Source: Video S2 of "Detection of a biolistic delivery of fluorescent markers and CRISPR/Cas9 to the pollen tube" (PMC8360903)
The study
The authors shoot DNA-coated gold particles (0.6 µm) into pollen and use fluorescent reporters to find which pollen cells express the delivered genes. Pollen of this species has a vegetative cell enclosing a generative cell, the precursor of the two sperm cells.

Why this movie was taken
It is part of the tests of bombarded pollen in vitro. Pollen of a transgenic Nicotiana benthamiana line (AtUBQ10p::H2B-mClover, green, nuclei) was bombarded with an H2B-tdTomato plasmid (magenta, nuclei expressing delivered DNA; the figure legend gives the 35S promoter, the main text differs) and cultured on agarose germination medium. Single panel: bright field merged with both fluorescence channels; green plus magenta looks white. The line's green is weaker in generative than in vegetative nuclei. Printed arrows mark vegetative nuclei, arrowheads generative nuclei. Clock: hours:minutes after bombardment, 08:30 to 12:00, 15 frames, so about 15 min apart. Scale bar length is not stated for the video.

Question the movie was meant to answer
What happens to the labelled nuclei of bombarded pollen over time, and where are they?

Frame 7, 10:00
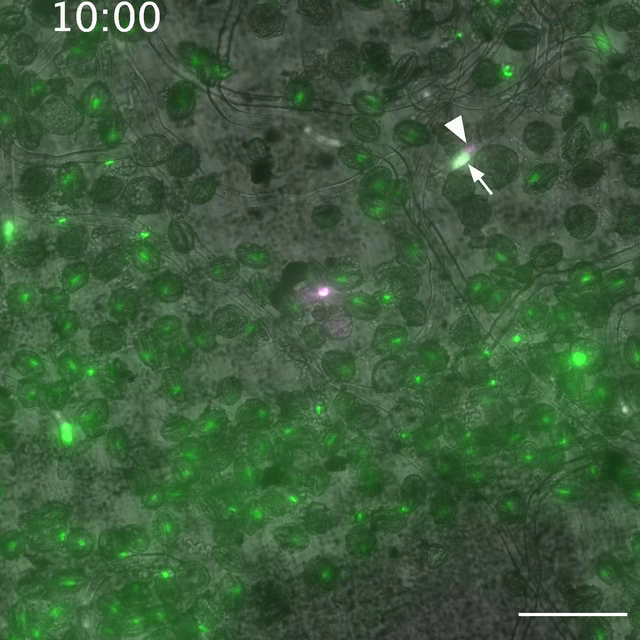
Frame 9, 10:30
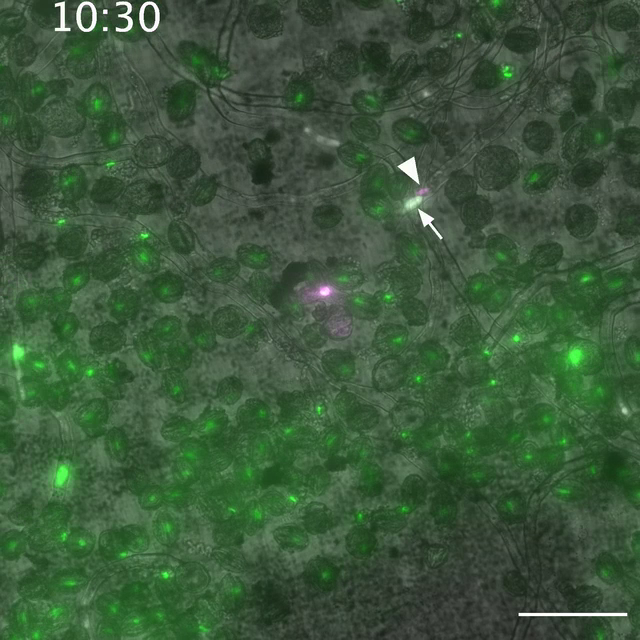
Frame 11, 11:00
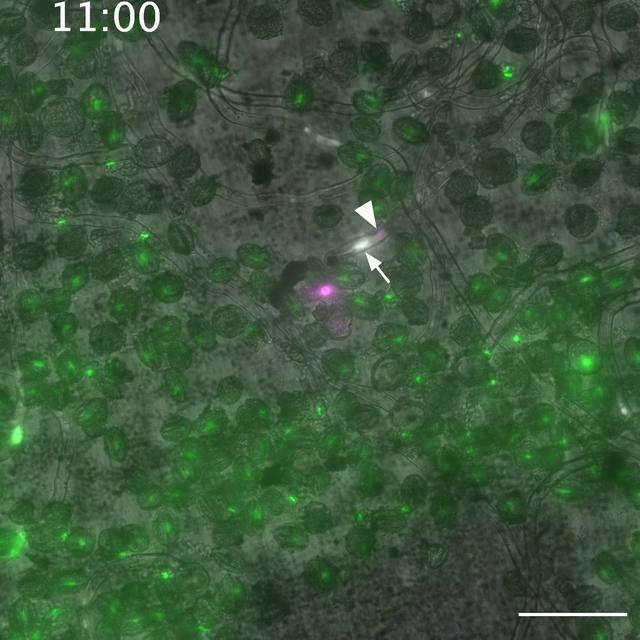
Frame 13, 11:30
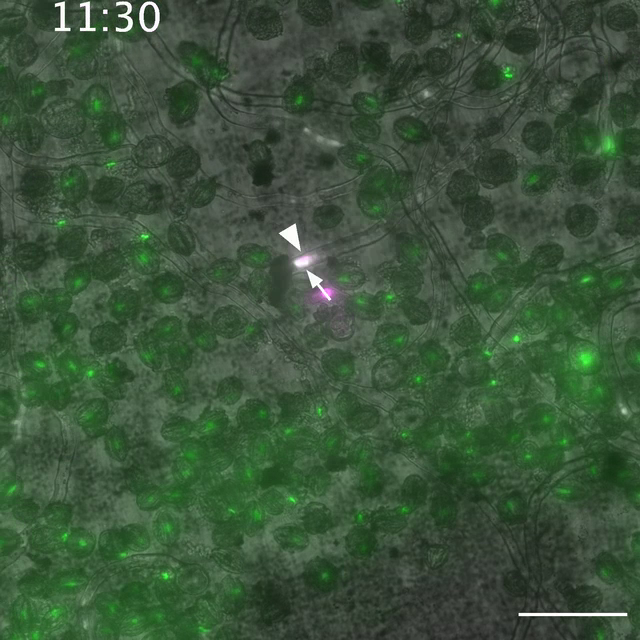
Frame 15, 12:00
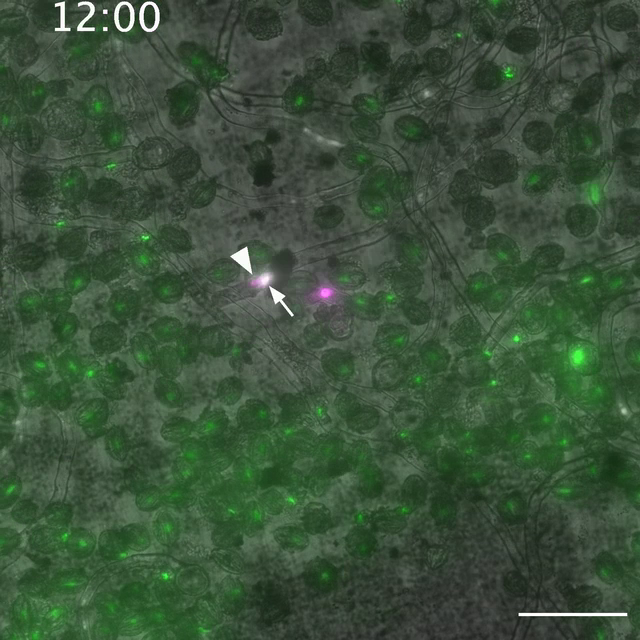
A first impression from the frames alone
Generative nucleus overtakes the vegetative nucleus while both still move toward the tip. Seen: the tdTomato-rich generative nucleus trails until 11:00, lies along the flank of the vegetative nucleus at 11:15 and 11:30, trails again at 11:45 and lies ahead at 12:00, while both keep advancing. Known: vegetative-first order is usual, and microtubule loss in tobacco makes generative-first tubes more common. Inference: a purely passive trailing tether cannot give this. The pair may rotate as a unit, or the generative cell may have its own motor-driven transport and slide past. The swap coincides with the tube meeting debris, so slowing or squeezing of the leading nucleus is a third possibility. The side-by-side stage may be the start of the swap.

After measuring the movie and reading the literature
Generative nucleus passes the pollen tube's leading nucleus
In one filmed pollen tube of a tobacco relative, the small generative (sperm-precursor) nucleus, which had followed the tube's own nucleus, draws level, falls slightly back, and in the last frame lies ahead of it while both still move toward the tip.

This is one event in one tube, and the lead is seen in one frame, the last. No test of its cause could be run: there is no depth, no fast imaging, no cytoskeleton label and no second tube to compare.

A Nicotiana pollen tube carries two bodies toward its tip: its own vegetative nucleus, usually in front, and the generative cell that will make the sperm. Here the generative nucleus has little green and looks magenta, while the vegetative nucleus looks white.

The order does change. From 10:00 to 11:00 the generative nucleus trails by about 14-20 px (roughly 13-20 um; checks, scale). At 11:15 it lies on the flank of the vegetative nucleus. At 11:30 and 11:45 it is 4 and then 9 px behind. At 12:00 it is about 10 px ahead. The sign in each frame survives 36 analysis settings. Colours recorded at different moments cannot explain the final lead: the vegetative nucleus appears in both channels and its centroids agree within 1.5 px along the tube. One stationary speck is off by 2.6 px, so the +2 px at 11:15 is not a lead, but +10 px is. At 12:00 no magenta excess remains on the rear side.

What it means is less certain. Both nuclei keep advancing, but unevenly: the vegetative nucleus slows from 40 to 18.5 px per 15 min and then takes 23 px, whereas the generative nucleus alternates long and short steps (55, 23, 14, 42 px). The gap already varied before the debris (Fig 4a). This suggests two loosely linked cargoes and argues against strictly passive towing behind; it does not show a motor. Streaming, orbiting of the pair and projection remain open.

The debris is a weak cause. The tip reaches it at about 11:00-11:15, but the first catch-up came at an ordinary vegetative speed, the generative nucleus lost ground when the vegetative nucleus was slowest, and the pass came as it sped up again.

The source paper reports only delivery of the generative cell; Fig 4a stops at 10:45, before the swap. Generative-first order in tobacco becomes commoner without microtubules (reviewed in PMC11211427). Arabidopsis sperm cells move independently after dissociation (PMC7921805), and sperm lead when the vegetative nucleus loses its linkers. Wild-type Arabidopsis is 96-100% vegetative-first (PMC8062503). Ten searches found no filmed swap, but the key tobacco papers could not be opened. It is a real, modest, single instance of a known kind.

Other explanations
1. The pair tumbles, orbits or is re-ordered by streaming as one unit (25%). For: they stay within about 10 px from 11:15 to 12:00. Against: the offset is not monotonic (+2, -4, -9, +10), and the vegetative nucleus stays elongated along the tube, so rigid end-over-end rotation is unlikely; orbiting between frames is not excluded.
2. Slowing or squeezing of the leading nucleus at the debris (12%). For: the tip, about 45 px ahead of the vegetative nucleus at 10:45, reaches the debris at about 11:00-11:15, when the debris shifts, and the vegetative nucleus slows to 18.5 px at 11:30-11:45. Against: the first catch-up, 11:00-11:15, came while the vegetative step was ordinary (33.5 px); in its slowest interval the generative nucleus lost ground (-3.6 to -8.9); the pass came while the vegetative nucleus was speeding up again (18.5 to 23 px). No constriction can be measured in this widefield merge.
3. Projection: the pair is tilted in z where the tube passes debris (7%). For: widefield, focus changes, not testable here. Against: the tube continues down-left at 12:00, and a 9 um reversed lead would need a steep or back-turned tube.
4. Channel lag or misregistration (2%). Against: the same nucleus coincides in both channels to at most 1.5 px. For: one speck is off by 2.6 px, still far below 9.8 px.
5. The leading magenta is not the generative nucleus, e.g. a sister nucleus after division (4%). For: sperm cells are seen at 10 h in this paper (Fig 2i). Against: one magenta lobe only, and none trails at 12:00.

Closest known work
Nearest opened: PMC7921805: Arabidopsis sperm cells move in a saltatory way, and independently once the germ unit dissociates; argues against passive towing. Differs: sperm cells, no filmed overtaking of the vegetative nucleus in the passages read. 
PMC11211427 (opened): reviews that in Galanthus and tobacco, blocking microtubules raises the proportion of tubes with the generative cell first and the inter-nuclear distance (Astrom 1995, Laitiainen 2002; not opened). Same: generative-first order in tobacco. Differs: drug-treated, proportions of tubes.
PMC8062503 (opened): vegetative nucleus ahead in the apical region in 96-100% of wild-type Arabidopsis tubes; bounds how rare reversal is there.
PMC9729840 (opened), PMC4765795 (opened), PMC7529407 (opened): nuclear-linker mutants or dominant-negative lines show sperm-first order. Differs: genetic, no mid-growth reversal in an unmutated tube in the passages read.
PMC12736560 (opened): tobacco microtubules; nothing on order in the passages read.
Left as new: one filmed change of order during growth, in one drug-free but bombarded and transgenic N. benthamiana tube.

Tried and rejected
First automatic trackers caught printed arrows (a check and the 09:30-09:45 values); not used. The magenta grain nucleus nearby was rejected as a registration control: its apparent channel offset reached about 10 px, because arrows, neighbours and cytoplasmic tdTomato confound its centroids. Misregistration, drift and repeated frames were tested and do not explain the swap. My first idea, that slowing at the debris caused the pass, was demoted because the interval-by-interval steps go against it. Video S1 was rejected as a control because the generative nucleus is not labelled apart. Ten literature searches gave no filmed swap of order; the older tobacco papers were not returned by any search.

